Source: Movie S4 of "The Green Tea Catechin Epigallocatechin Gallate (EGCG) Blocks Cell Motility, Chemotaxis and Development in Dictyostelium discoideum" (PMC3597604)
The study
The authors expose starving Dictyostelium discoideum amoebae to catechins, mainly epigallocatechin gallate (EGCG), and examine development, cAMP signalling, cell movement and gene expression.

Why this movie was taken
It follows cAMP signalling during aggregation in 3 mM EGCG; Movie S3 is the untreated counterpart. AX4 cells expressing the FRET sensor Epac1-camps were plated as a monolayer on 1% agar containing EGCG, without nutrients. Single panel, 10x objective. The heat map shows the CFP/YFP ratio, an indicator of cytosolic cAMP: yellow is high, purple is low. The meaning of black is not stated. Field 0.8 × 0.8 mm (about 3.1 µm per pixel). The printed clock runs from 08:20:00 to 14:19:00 (h:min:s), probably time since plating, though this is not stated. The caption gives 30 s between images, but the clock and the number of distinct frames suggest about 1 min between distinct frames, each shown twice.

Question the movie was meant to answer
How does cytosolic cAMP vary in space and time across a population of starving cells in the presence of EGCG?

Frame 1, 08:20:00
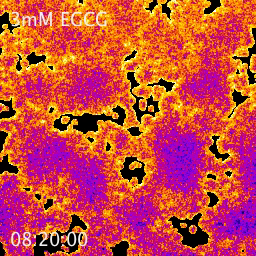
These are starving Dictyostelium amoebae, which normally stop living singly and gather into multicellular mounds by relaying cAMP. In untreated cells, secreted cAMP binds the receptor cAR1 on neighbours and activates adenylyl cyclase ACA. Those cells make and secrete more cAMP, then adapt while phosphodiesterases clear it. The result is waves, typically every 5 to 10 minutes, that cells climb chemotactically into streams. Epac1-camps reports the intracellular part of this cycle: cAMP binding lowers its FRET and raises CFP/YFP. The experiment asks whether the relay still organises itself in 3 mM EGCG.

At 08:20 the cells still form a nearly continuous sheet, without streams or mounds. If the clock counts from plating, this is late, since untreated cells often aggregate by about this time. The black areas are probably cell-free gaps, as a few isolated cells or small clumps sit inside them. The ratio is uneven: low patches, roughly 100 to 200 µm across and many cells wide, lie within the sheet, and higher values surround them and line the gaps. Neighbouring cells may therefore share a cAMP state, but no clear ring or spiral is visible. One frame cannot separate a passing wave from a fixed difference, and cell density or weak signal at gap edges could also bias the ratio.

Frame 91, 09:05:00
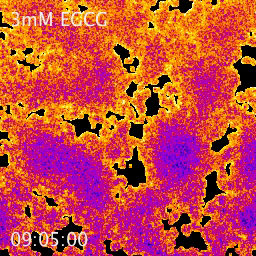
The upper-left cells are probably just starting to pulse cAMP, very weakly and in place. Their patch brightens briefly at 08:56, 09:01 and 09:05 and dips between, a rhythm of about 4 to 5 minutes that barely rises above noise, and the upper-right cells flicker similarly. The larger lower-left and right-hand patches show no clear rhythm yet. A few cells in each place may be entering the cycle of synthesis, adaptation and breakdown without yet recruiting the sheet.

The low-ratio patches otherwise stay put, and no front sweeps the sheet. They lie away from gaps, and the ratio falls steadily with distance from a gap edge, so much of this standing pattern may follow cell density or thickness rather than cAMP.

Aggregation has not begun in 45 minutes. Cells at gap margins rearrange, so the long central gap breaks up while the rounder one below it enlarges, and single cells or small clumps come and go inside the gaps. EGCG has therefore not stopped motility. Pulses this weak would give cells little common chemotactic cue, which fits the lack of shared direction.

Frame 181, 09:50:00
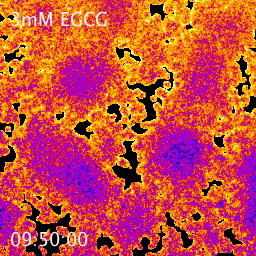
The cells are building local cAMP oscillators. The upper-left group now pulses every 4.5 to 5 minutes, with highs at 09:15, 09:19, 09:23, 09:28, 09:32, 09:37, 09:42 and 09:47, and its swing has roughly doubled or tripled since the first faint pulses. The upper-right cells keep almost the same beat and timing. The right-hand group joins with the same tempo but peaks more than a minute later. Fixed crowding could set where patches sit, but density cannot reverse every few minutes, so these are cAMP changes and not a focus or lamp drift shared by the field.

Two territories are still composite. The upper-right one holds two foci and the elongated lower-left one appears to hold two as well, each pair 1.5 to 2 minutes apart in phase, as if separate small groups had started pulsing side by side. The growing amplitude is what recruitment of neighbours by relay would produce, though stronger responses in the same cells would look alike.

Cells still crawl and reshape gaps by tens of micrometres within minutes. Total gap area stays near 9% and no stream or mound forms, so the pulses do not yet gather cells.

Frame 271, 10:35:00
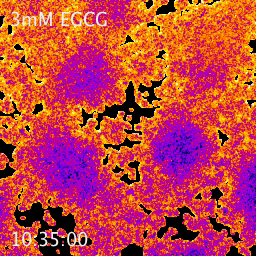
All the main cell groups now pulse cAMP every 4.7 to 5 minutes and with growing swings. The upper-left and upper-right groups rise almost together through about 10:17. The lower-left group peaks up to a minute before the upper-left at first and is in step with it by about 10:29, while the right-hand group follows the upper-right by about a minute or more. The two strongest patches therefore seem to trade places only because they are at different points of the same kind of cycle. Neighbouring groups share a tempo, but no front sweeps the whole sheet.

Separate foci are falling into step inside each territory. The lag between the two upper-right foci shrinks from about 2 minutes to 1, and that between the two lower-left foci from about 1.5 minutes to under half a minute. The lower-left patch looks rounder as a result. Cells joined by relay would entrain like this, and the faster or stronger focus usually wins.

Gap area is no larger on average than before, although some gaps merge and shift. The rounder signalling patches are therefore not yet evidence that cells are drawing inward, and there are still no streams or mounds.

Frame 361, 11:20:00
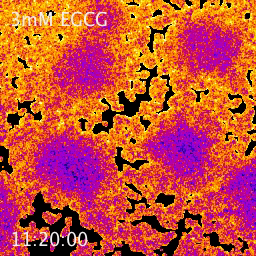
The cell groups keep a beat near 5 minutes, but the upper-right group has slipped out of step with the upper-left. They rose almost together an hour earlier; now the upper-right cycles slightly faster, about 4.8 minutes against 5 or a little more, and by about 10:53 it is nearly half a cycle away. A relay tying the field together would have prevented that slip, so signalling between these neighbours must be weak.

The lower-left group is not stuck low. It rises and falls fully with each cycle, in step with the upper-left group to within about half a minute, but around a lower average ratio, possibly because its cells are denser. The upper-right territory, which has pulsed since before 09:20, now concentrates around its far focus, while the focus nearer the right-hand group fades almost completely. Its cells may have moved, or may have been drawn into the stronger neighbouring rhythms.

Cells between territories keep opening and closing gaps, which cover only about a tenth of the sheet, and no streams or mounds form. Strong local oscillation has therefore run for an hour or more without visibly gathering cells. Chemotactic pull may be too short-ranged, or the cells may respond poorly to it.

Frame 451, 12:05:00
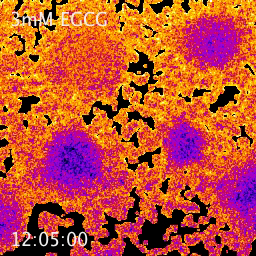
The cells have settled into two pairs of territories that alternate. The upper-left and lower-left groups peak together to within about a minute, at roughly 11:21, 11:26, 11:31 and so on to 12:01. The right-hand and upper-right groups peak in between, from about 11:23 to 12:03. Each group beats every 4.9 to 5 minutes, which is a normal early-aggregation tempo: untreated cells in other work average about 5.6 minutes (PMC6345914). Synthesis, adaptation and breakdown are evidently cycling normally in EGCG. The steady offset could mean weak coupling, or simply nearly equal natural periods.

Pulses cross the territories instead of rising everywhere at once. In the upper-left group the flank away from the lower-left group leads by about half a minute, so a small front probably sweeps each group and stops at its margin.

Territories become sharper-edged. The low zone of the right-hand group narrows from about 180 to 130 µm, and gaps widen along the lower sheet. Cells may be starting to draw inward, but sharper signalling boundaries could look similar. There are no streams or distinct mounds, so the oscillators still do not organise collective migration.

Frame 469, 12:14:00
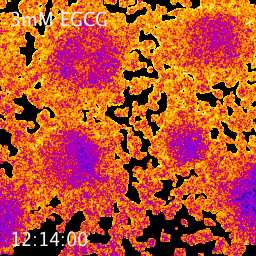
Cells in most territories keep pulsing cAMP about every 5 minutes. The group right of the central gaps is low at 12:05, high at 12:08, low at 12:10, high again by 12:13 and falling at 12:14. The upper-right group keeps nearly the same phase, while the upper-left does roughly the opposite, low at 12:07 to 12:08 and at 12:12 to 12:13. In the upper-left group cAMP recovers first on the flank away from the lower-left group at 12:09, so a front crosses it. The tempo is normal despite EGCG; what looks unusual is that the pulses stay within each territory.

The lower-left group breaks with its regular beat. It still rises as a whole at 12:07, but by 12:11 and 12:12 it holds a low zone on the side away from the central gaps, and at 12:14 the low zone is on the near side. Its two halves are now out of phase, so a front is crossing it more slowly, or the wave within it has broken.

Gaps widen from about 14% to 17% of the field and isolate clumps along the lower sheet, consistent with weak inward gathering, but no streams form. The outer parts of each territory pulse more weakly than its centre, and the thin cells at gap edges show no clear rhythm, perhaps because edge bias hides it.

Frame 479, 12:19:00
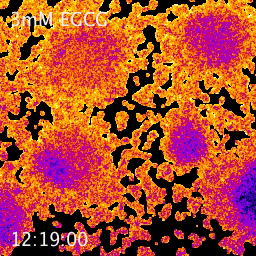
The cells pulse cAMP briefly and then spend longer near the low state, so neighbouring territories need not be strict opposites. The upper-right group stays low at 12:15 to 12:16, peaks at 12:17, is still high at 12:18 and is low again a minute later; the group right of the central gaps follows, less completely. The upper-left group rises between 12:14 and 12:15, then falls back to its usual trough by 12:17. Such quick falls suggest that adaptation and phosphodiesterase still act fast in EGCG.

In the lower-left territory, the low zone lies toward the central gaps at 12:14, on the far side at 12:15 and 12:16, spreads over most of the group at 12:17, is left only toward the gaps at 12:18 and lies on the far side again at 12:19. The far side therefore both falls and recovers first, and the sequence repeats in about 4 minutes. That fits a front entering from the far side and crossing toward the gaps, faster than the 5-minute beat next door. A wave circling inside the group is possible, but these few minutes do not show one.

The group right of the central gaps becomes more isolated as gaps widen beside and below it. Short cell chains lie nearby, but no stream clearly converges on it, so gathering remains local at most.

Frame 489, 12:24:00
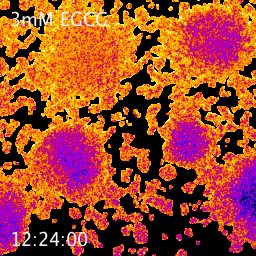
The cells now break their sheet apart around the oscillating territories, the clearest sign so far of local gathering. Cell-free area jumps from about 19% to 29% of the field in six minutes. Strands spanning the space between the lower-left and right-hand groups at 12:19 separate into clumps by 12:24, while both groups' margins become more continuous. Cells may follow their nearest pulsing centre, although clumping or adhesion could also open these gaps, and the loose clumps show no clear net drift toward the groups. There are still no long streams.

The upper-left group keeps its beat of 4 to 5 minutes: high cAMP at 12:19 to 12:20, low at 12:22, high at 12:24. At 12:23 part of its middle recovers before its surroundings, suggesting a pulse spreading outward. The upper-right and right-hand groups peak near 12:22 instead, so neighbours remain out of phase.

In the lower-left group, the low zone sits on the far side at 12:19, toward the gaps at 12:21, on the far side again at 12:22 to 12:23, and forms a diagonal by 12:24. Fronts thus recur every 3.5 to 4 minutes, faster than in the other groups. Fast repeats are typical of spirals in untreated Dictyostelium, but crossing fronts would explain these frames as well.

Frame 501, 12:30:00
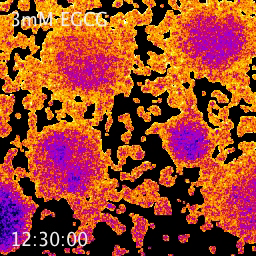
The cells now run two cAMP rhythms. Most territories pulse about every 5 minutes: the upper-left group peaks at 12:24 and 12:29, while the upper-right and right-hand groups peak together at 12:27, 5 minutes after their last peak. In the upper-left group, cAMP falls first on the side toward the lower-left territory at both 12:25 and 12:30, and recovers first there at 12:28. These pulses start on the opposite flank from those around 12:09, so the origin has moved within the group.

The lower-left group beats faster and never rises as a whole. Its diagonal low zone at 12:24 roughly recurs at 12:27 and 12:30, with the deepest zone toward the gaps at 12:28, a repeat of a little over 3 minutes. At 12:25 a higher-cAMP band separates two low areas. This fits a wave that has broken and curled up to circle inside the group, re-exciting cells before the 5-minute beat would.

Gaps widen around the lower-left and right-hand groups, and the latter grows tapered extensions, consistent with local inflow. Yet the round clump beneath it touches it and separates again, and no long streams form.

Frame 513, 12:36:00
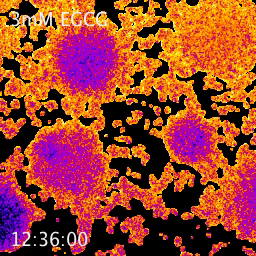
The cells in the lower-left territory probably carry a self-sustaining rotating wave. The low zone lies toward the central gaps at 12:31, along the lower edge and splitting at 12:32, on the far side at 12:33, through the middle and gap side at 12:34, along the lower edge at 12:35 and on the far side again at 12:36. The zone thus circles clockwise as viewed, about every 3.3 to 3.5 minutes, around a point off the group's centre where cAMP varies least. With about three samples per turn the direction depends on that period being right. Rotation means each cell is re-excited as soon as it recovers, which explains why this group is faster than its neighbours.

Elsewhere, synthesis and clearance still cycle in about 5 minutes. The upper-left group peaks at 12:34, and its cAMP again falls first on its lower side at 12:35. The upper-right group recovers from its outer side at 12:31, peaks at 12:32 and is high again by 12:36. The right-hand group peaks at 12:32 to 12:33 and is still low at 12:36, so it trails slightly.

The right-hand group's pointed extension is largely gone by 12:32 and its margin rounds, so it was not a developing stream. The scattered clumps still show no collective inflow.

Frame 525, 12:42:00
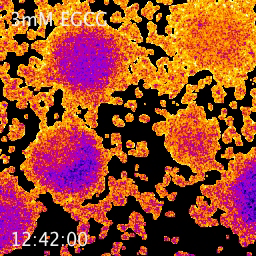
Most of the cells' territories keep the 5-minute cAMP clock while the lower-left one keeps its faster wave. The upper-left group peaks at 12:39, 5 minutes after its last peak. At 12:38 it recovers first on its outer, left flank, and at 12:40 cAMP falls first there too. The pulse now enters from a third direction, so this group has no fixed pacemaker site. The upper-right group is high at 12:36 to 12:37 and again at 12:41 to 12:42. The right-hand group rises half a minute to a minute later, at 12:37 to 12:38 and 12:42 to 12:43. These two have stayed this close for over an hour, which suggests weak coupling or closely matched periods.

In the lower-left territory, the low zone is toward the gaps and lower edge at 12:38, on the far side at 12:39 and 12:40, split at 12:41 and back toward the gaps and lower edge at 12:42. The clockwise turn continues at about 3.5 minutes, slightly irregularly.

Strands below the lower-left and right-hand groups thin or detach, leaving more separate clumps. Territories are isolating, but cells still form no long streams.

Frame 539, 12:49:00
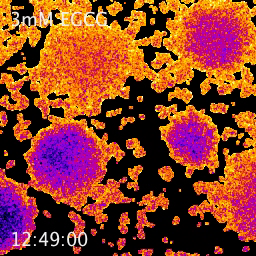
The cells of the lower-left group stop circling their cAMP wave and pulse together again. Their cAMP is raised across the group at 12:43, deeply low almost everywhere at 12:45 to 12:46, and raised again at 12:48. That is a 5-minute beat with larger swings than during the rotation. The group therefore rejoins its neighbours' tempo. The rotating wave probably lost its core or was overrun by a pulse spreading from the far side, where the low zone reappears first at 12:44 and 12:49.

The upper-left group peaks at 12:44 and 12:49, holding its 5-minute beat; at 12:48 it recovers last on the side facing the lower-left group. The upper-right group peaks again at 12:46 to 12:47, and the right-hand group peaks at 12:47, is still high at 12:48 and is low by 12:49, so it trails by a minute or less.

The bridge between the two left-hand groups breaks up and the right-hand group loses its lower strand, leaving rounder, isolated territories. Cells are probably retracting or drawing inward locally, still without streams.

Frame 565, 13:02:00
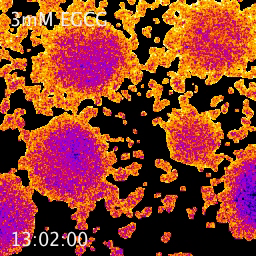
The cells pulse cAMP territory by territory, and the lower-left group now does so as a whole. Its cAMP is raised across the group at 12:53 and 12:58, falls almost everywhere by 12:55 and again by 13:00, and is recovering at 13:02, so the 5-minute beat holds. The fall within 2 minutes implies that cAMP synthesis shuts off and breakdown stays quick in EGCG.

The upper-left group peaks at 12:49, 12:54 and 12:58, and the upper-right at 12:51, 12:56 and about 13:00. The two left groups stay within about a minute of each other, as do the two on the right, with the right-hand group still low at 13:00 and high by 13:02. The pairs remain about half a cycle apart.

The upper-left territory rounds up as gaps opening beneath it leave it more isolated. Yet the clump below the right-hand group changes shape repeatedly without being drawn in over several pulses. Loose clumps shift by roughly 4 µm between minutes but show almost no net drift toward the nearest group. Their cells may be motile, so the local cAMP cue is probably too weak to guide them, or they respond poorly to it.

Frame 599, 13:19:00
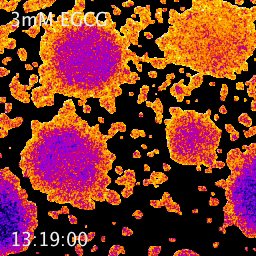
The cells keep pulsing at the normal tempo in 3 mM EGCG, now about every 4.7 minutes, and neighbouring territories form two alternating pairs. At 13:08 the upper-left and lower-left groups both have raised cAMP while the upper-right and right-hand groups are low; by 13:10 both pairs have reversed. The upper-right group is high at 13:05, 13:10, 13:15 and 13:19. The lower-left group falls from broadly raised to deeply low within those 2 minutes, so synthesis still shuts off and breakdown stays fast. The two left groups peak together at 13:03, 13:08 and 13:13, and the lower-left is up to a minute later at 13:18. The pairing could reflect weak coupling through the cells or agar between them, or just matched periods.

Territories become more isolated as the lower-left group loses its trailing strand and cell-free area grows from 37% to about 42%. Cells below the right-hand group touch its edge at 13:05, then separate, and its size hardly changes. Cells outside remain motile without streaming, so rhythmic signalling is probably failing to recruit them, whether through weak cAMP reach or poor chemotactic response.

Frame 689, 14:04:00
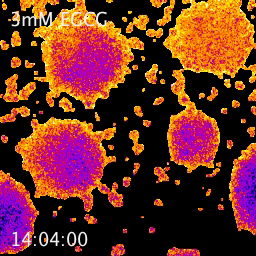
The cells have consolidated into separate, rounded groups that still oscillate in cAMP but do not merge. All of them quicken slightly, from about 4.7 to 4.3 to 4.4 minutes per pulse, as untreated cells also do on the way to mounds, though those have been seen to fall to about 2.5 minutes in loose mounds (PMC6345914). The lower-left group keeps pulsing across its whole width, with raised cAMP at 13:23, 13:27, 13:32, 13:36 and onward around a low average ratio. It now peaks 1.5 to 2 minutes after the upper-left group, so even the left pair slides out of step. Coupling between groups is loose.

Margins smooth and intervening clumps thin out, most clearly below the right-hand group, while cell-free area grows from about 43% to 52%. The larger groups shrink slightly in outline, for example the upper-left from about 305 to 285 µm across. Cells may be packing into flat early mounds, although thickness is unresolved and some may simply leave the field. Loose clumps still show little net drift toward them.

A short chain reaches from the right-hand group toward the upper-right one at 13:38, shortens, breaks by 13:56 and re-forms by 14:04. Cells connect locally without sustaining a stream.

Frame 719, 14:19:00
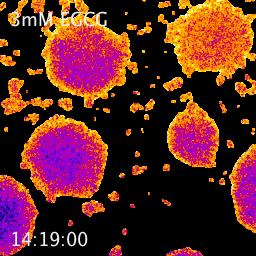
The cells keep pulsing cAMP inside separate compact groups to the end of the movie, with no common wave. The upper-left group is high at 14:09, low at 14:12, largely high at 14:14 and low by 14:16, while the upper-right group is low at 14:06 and 14:14 and high at 14:12 and 14:16. Synthesis, adaptation and breakdown therefore still cycle in EGCG, now about every 4.2 minutes. The upper-left group recovers last on its outer, left side at 14:06 and 14:14, suggesting pulses that cross it.

The lower-left group rises across its width at 14:07, 14:12 and 14:16, with deep lows between, so it remains a whole-territory pulser. Its rises look partial mainly because its average ratio is low.

Its cells form a smoother margin, but clumps below it stay separate or detach instead of joining. The right-hand group tapers toward its broken chain. The cells thus keep a working oscillator in EGCG while long-range recruitment stays weak, although this movie alone cannot say that EGCG causes the weakness.

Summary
Starving Dictyostelium normally gather by relaying cAMP: cAR1 activates ACA, cells secrete cAMP and adapt, and phosphodiesterases clear it. Epac1-camps reports the cytosolic part of that cycle. Here cells began at 08:20 as a nearly continuous sheet. By about 09:00 the upper-left cells pulsed faintly every 4 to 5 minutes. Over the next hour and a half their swings grew about fourfold, and other groups joined at nearly the same tempo. Twin foci inside the upper-right and lower-left territories fell closer in step, while the upper-left and upper-right groups slipped half a cycle apart. The lower-left group ran faster fronts from about 12:10, then probably a clockwise rotating wave of about 3.4 minutes from 12:24 to 12:43, before returning to whole-territory pulses. From 12:18 the sheet broke up around the territories. By 14:19 they were smooth-edged groups about 180 to 270 µm wide, probably flat early mounds, still pulsing about every 4.2 minutes. Cells between them had largely cleared, but loose clumps drifted inward by less than 1 µm per minute. Some may have packed in, left the field or lost detectable signal.

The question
Largely answered. In 3 mM EGCG, cytosolic cAMP oscillates at a normal tempo, 4.2 to 5 minutes, in separate territories a few hundred micrometres apart. Small fronts cross each territory in about half a minute to a minute, and none spans the field. At 13:08 the two left groups are high while the two right ones are low; at 13:10 this is reversed. In Movie S3 untreated cells also beat near 5.3 minutes, but across more than 60% of the sheet with almost one phase (06:40 to 07:10). They had merged into one thick, stream-like body by 08:20 and then carried spirals of about 3 to 3.5 minutes. EGCG therefore appears to delay gathering by hours and to break up the spatial reach of the relay, not its clock. This compares one field each, from different clock windows. The ratio is uncalibrated and lower where cells are probably thicker.

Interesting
First, signalling precedes gathering. Territories pulse strongly for more than two hours before the sheet breaks up, and most groups form near the early pulsing sites; the upper-right group settles at the farther of its two foci. Models make dense spots pacemakers (PMC6408547), but density is not measured here. I am fairly sure of the order, not of the cause. Test: map density separately, track cells, and pulse cAMP locally to try to move a centre.

Second, loose cells hardly move toward groups that pulse beside them. Pulse amplitude falls from the centre of each group to little beyond 140 µm, so the cue may not reach them, or EGCG may weaken chemotaxis. Cells at edges also read high in the untreated movie, so their high ratio is probably partly bias. Confidence is moderate for the weak drift. Test: place EGCG-treated cells in an imposed cAMP gradient, and use a non-binding Epac control.

Third, wave form is changeable. The upper-left group's pulses enter from different sides within half an hour, and the lower-left group switches between whole-group pulses and probable rotation. Confidence is moderate for the rotation, seen over about six turns at one-minute sampling. Test: image every 5 to 10 seconds, and vary extracellular phosphodiesterase activity.

